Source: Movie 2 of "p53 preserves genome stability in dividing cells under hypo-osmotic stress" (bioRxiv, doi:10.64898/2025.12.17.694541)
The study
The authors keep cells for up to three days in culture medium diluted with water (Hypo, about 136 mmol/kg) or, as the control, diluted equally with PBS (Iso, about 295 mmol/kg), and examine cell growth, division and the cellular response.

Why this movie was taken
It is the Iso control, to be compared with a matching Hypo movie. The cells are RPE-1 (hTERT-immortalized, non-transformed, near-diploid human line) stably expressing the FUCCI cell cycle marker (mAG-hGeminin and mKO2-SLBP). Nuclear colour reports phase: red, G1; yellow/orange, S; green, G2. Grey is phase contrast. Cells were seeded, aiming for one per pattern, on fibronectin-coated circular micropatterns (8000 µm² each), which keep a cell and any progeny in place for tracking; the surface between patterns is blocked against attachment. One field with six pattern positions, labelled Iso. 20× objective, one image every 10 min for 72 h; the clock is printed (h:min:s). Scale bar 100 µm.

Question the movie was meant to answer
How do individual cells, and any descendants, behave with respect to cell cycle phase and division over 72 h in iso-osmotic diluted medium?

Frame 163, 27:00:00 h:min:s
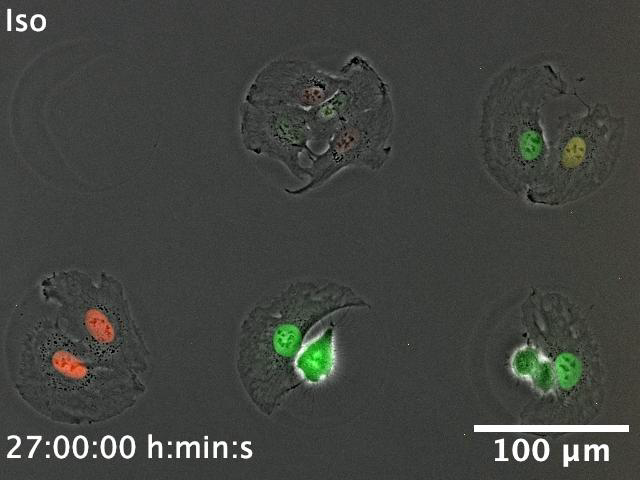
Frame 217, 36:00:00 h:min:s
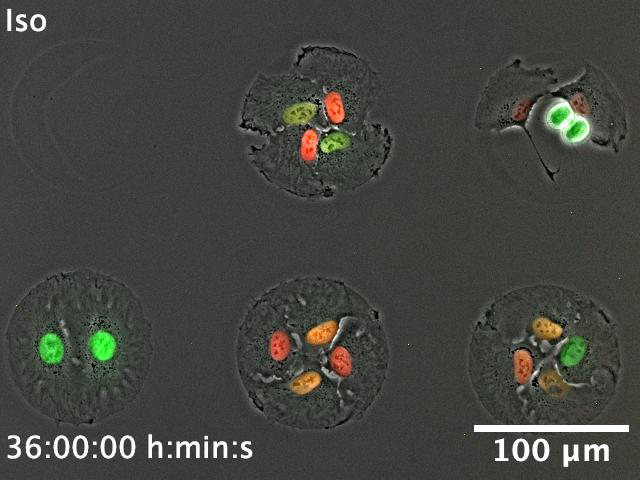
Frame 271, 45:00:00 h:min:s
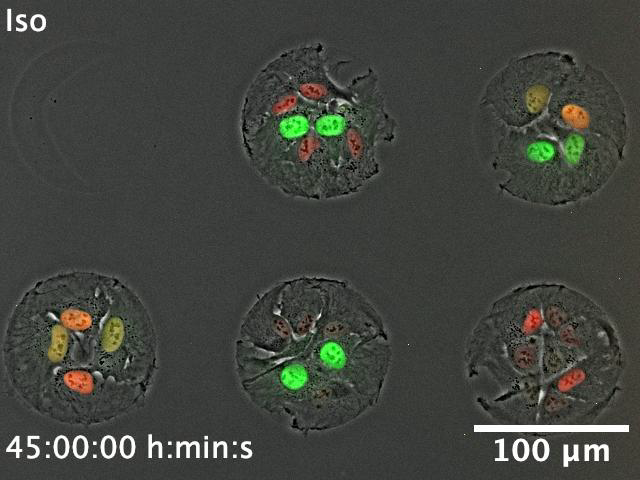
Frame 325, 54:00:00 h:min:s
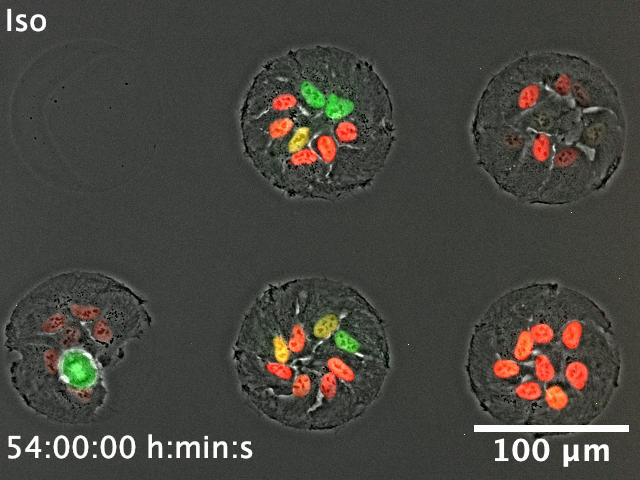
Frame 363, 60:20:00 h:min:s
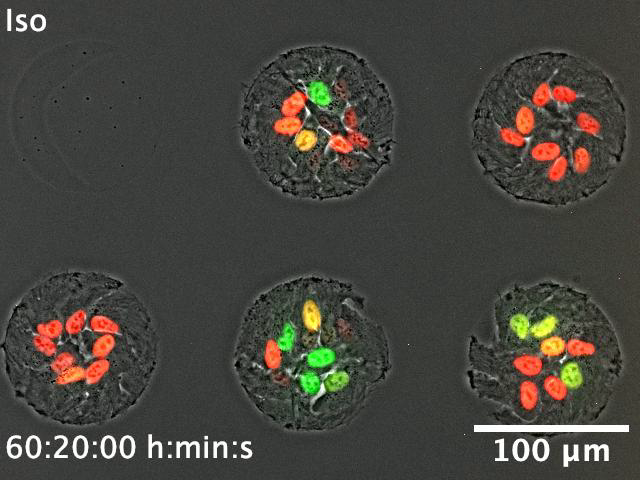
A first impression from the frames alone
The fastest lineage becomes the slowest after its third division. Seen: the lower-right cells divided at about 27:00-29:00 and again at 40:10-43:50, short cycles of roughly 13-15 h, and were the first lineage to reach eight cells with all the late divisions clustered. At 51:20 and 54:00 all eight are still essentially SLBP-only, while the upper-middle and lower-middle discs, which reached eight about 4 h later, already hold S and G2 cells. The generation times of those that divide again rise to at least 20 h. Equal cell number on equal area argues against density alone. Inference: cells that divide early may be born small and pay this back with a longer G1 (size homeostasis). Inherited p21 or replication stress from a rushed cycle are alternatives. Established: size-dependent lengthening of G1 is described in cultured mammalian cells.

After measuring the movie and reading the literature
One fast cell family later stalls in G1
In a control movie, 1 of 5 cell families reached eight cells fastest after its first division and then waited longest before copying its DNA again (1 of 8 cells had started by 12 hours), but its nuclei were not smaller and another family with almost equally short cycles did not stall, so paying back small size is not supported and the cause is untested.

What could not be tested comes first: birth volume, p21, p53 or CDK2 in these cells, and repetition in other Iso FUCCI fields. The cause is therefore open.

What is seen. Five single RPE-1 cells each found a family on an island of equal nominal area. The lower-right family takes 32.7 h from two to eight cells, against 34.7-41.3 h, finishing at 43:50, about 4 h before the two middle discs. Its eight cells then stay in G1: 1 of 8 is in S within 12 h of birth, against 5, 5 and 6 of 8 in lower-left, upper-middle and lower-middle, and 2 of 8 in upper-right. Median G1 is 20.2 h, against 9.3-14.3 h. Four of 8 divide again, a fifth reaches S, three stay in G1 for at least 28 h.

What weakens it. This is 1 of 5 families. Its lead was small: lower-left had the same third cycle (14.8 versus 14.6 h), and lower-middle a faster second one. Lower-left nevertheless left G1 at a median 11.8 h. Upper-right and lower-left also show about 8 h with all eight cells red. Some disc would look as extreme in 20% of shuffles.

What speaks against a pure-chance reading. The lower-middle family is unusually quick (uncorrected p 0.0053), lower-right is nominally slow (0.033), and in upper-right the first-born pair never enters S, so families or discs may differ. I lowered the chance reading to 60% for this.

Why size payback is not supported. It needs small newborns. Lower-right nuclei are 144 um2 at 4-6 h (others 129-137) and their mothers' G2 nuclei are ordinary (222 versus 219-232); cells that never leave G1 lie within the range of those that do. Nuclear area is a published proxy for size, but the windows pool repeated frames and unequal ages. Across discs, third cycle versus fourth G1 runs in the predicted direction (rho -0.8, n=5, exact p 0.13); second versus third cycle does not (+0.3).

Explanation. RPE-1 cells are known to vary in G1 and to enter p53/p21-dependent arrest after mitosis, sometimes in one sister. This plus slowing in full islands is sufficient, but neither was measured here. In a different Iso disc (Movie 4) a p53 reporter rises in some nuclei late: consistent, not the same cells.

Source paper. It pools generations 1-3 and does not compare families or follow generation 4.

Next test: many Iso discs, mother cycle against daughter G1, with volume and p21.

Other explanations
1. Inherited or family-shared state (p21, replication stress, other memory), about 20%. For: LR all slow, LM mostly fast, UR first pair both arrested; mother-to-daughter p21 correlation is published in RPE-1. Against: no marker here, no mitotic error noticed in the crops inspected, LR relatives diverge (12 to over 28 h).
2. Size payback, about 10%. For: across discs generation-3 cycle versus generation-4 G1 has rho=-0.8 (n=5, exact p=0.13); UR first pair; size-dependent G1 is established. Against: LR nuclei 144 um2 at +4-6 h (other discs 129-137, SD 25-34, nuclei-frames not independent) and 167 at +8-10 h (132-156; S cells excluded, which could bias other discs low); LR mothers' G2 nuclei 222 (219-232); at frame 285 non-entering LR tracks 557, 563, 566 were 148-154, entering tracks 509, 561, 564, 567 were 91-169, late-entering 568 142 (ages differ). LL: 14.8 h cycles but 11.8 h G1. Generation 2 versus 3: rho +0.3, n=5. UM daughters born at 283-286, after mothers' cycles of roughly 21-22 h: G1 8.2, 10.9, 14.2, over 24.8 h; those born at 246-250 after roughly 15 h: 7.0, 7.8, 11.0, 22.3 h; no shortening after long cycles.
3. Disc-specific environment, about 9%. For: LR edge retracts late. Against: same nominal area and cell number; retraction follows the delay.
4. Imaging artefact, about 1%: the same thresholds find S and G2 elsewhere at the same times and in LR later.

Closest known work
Nearest, opened: PMC5364389, live hTERT-RPE1; heterogeneous G1 length and p53/p21-linked post-mitotic G1 arrest in unperturbed culture, including single-sister arrest. Same: line and behaviour. Differs: no micropatterns, no fast-then-slow family. Left as new: one family whose eight cells are slow together, n=1.
PMC6031432 (opened): small nuclei at birth go with longer G1 (HeLa, r=-0.41; it cites confirmation in Rpe1). Same: proposed mechanism and the nuclear-area proxy. Differs: LR nuclei are not small.
PMC7018508 (opened): inherited size and speed; mother-daughter cycle correlation near zero or negative when growth-limited, positive when progression-limited. Same: cycle compensation. Differs: human cancer and mouse ES cells, many trees.
Not opened, search abstracts only: PMC5876018 and PMC6095894 (size control); PMC8501981 (says cycle perturbations are offset in later generations).

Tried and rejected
First watershed counts missed overlapping nuclei after about 54 h and were not used for late counts. A first survival table scored all eight LL cells as entering S; a check shows one stays red, and a check replaces it (LR p changed from 0.019 to 0.033). Size payback tested on daughters, mothers and single tracks: no deficit. Cycle compensation between generations 2-3 and 3-4: not significant, though the latter is in the predicted direction. Movies 3 and 4 cannot serve as repeats. Searches on contact inhibition and density gave no close match.

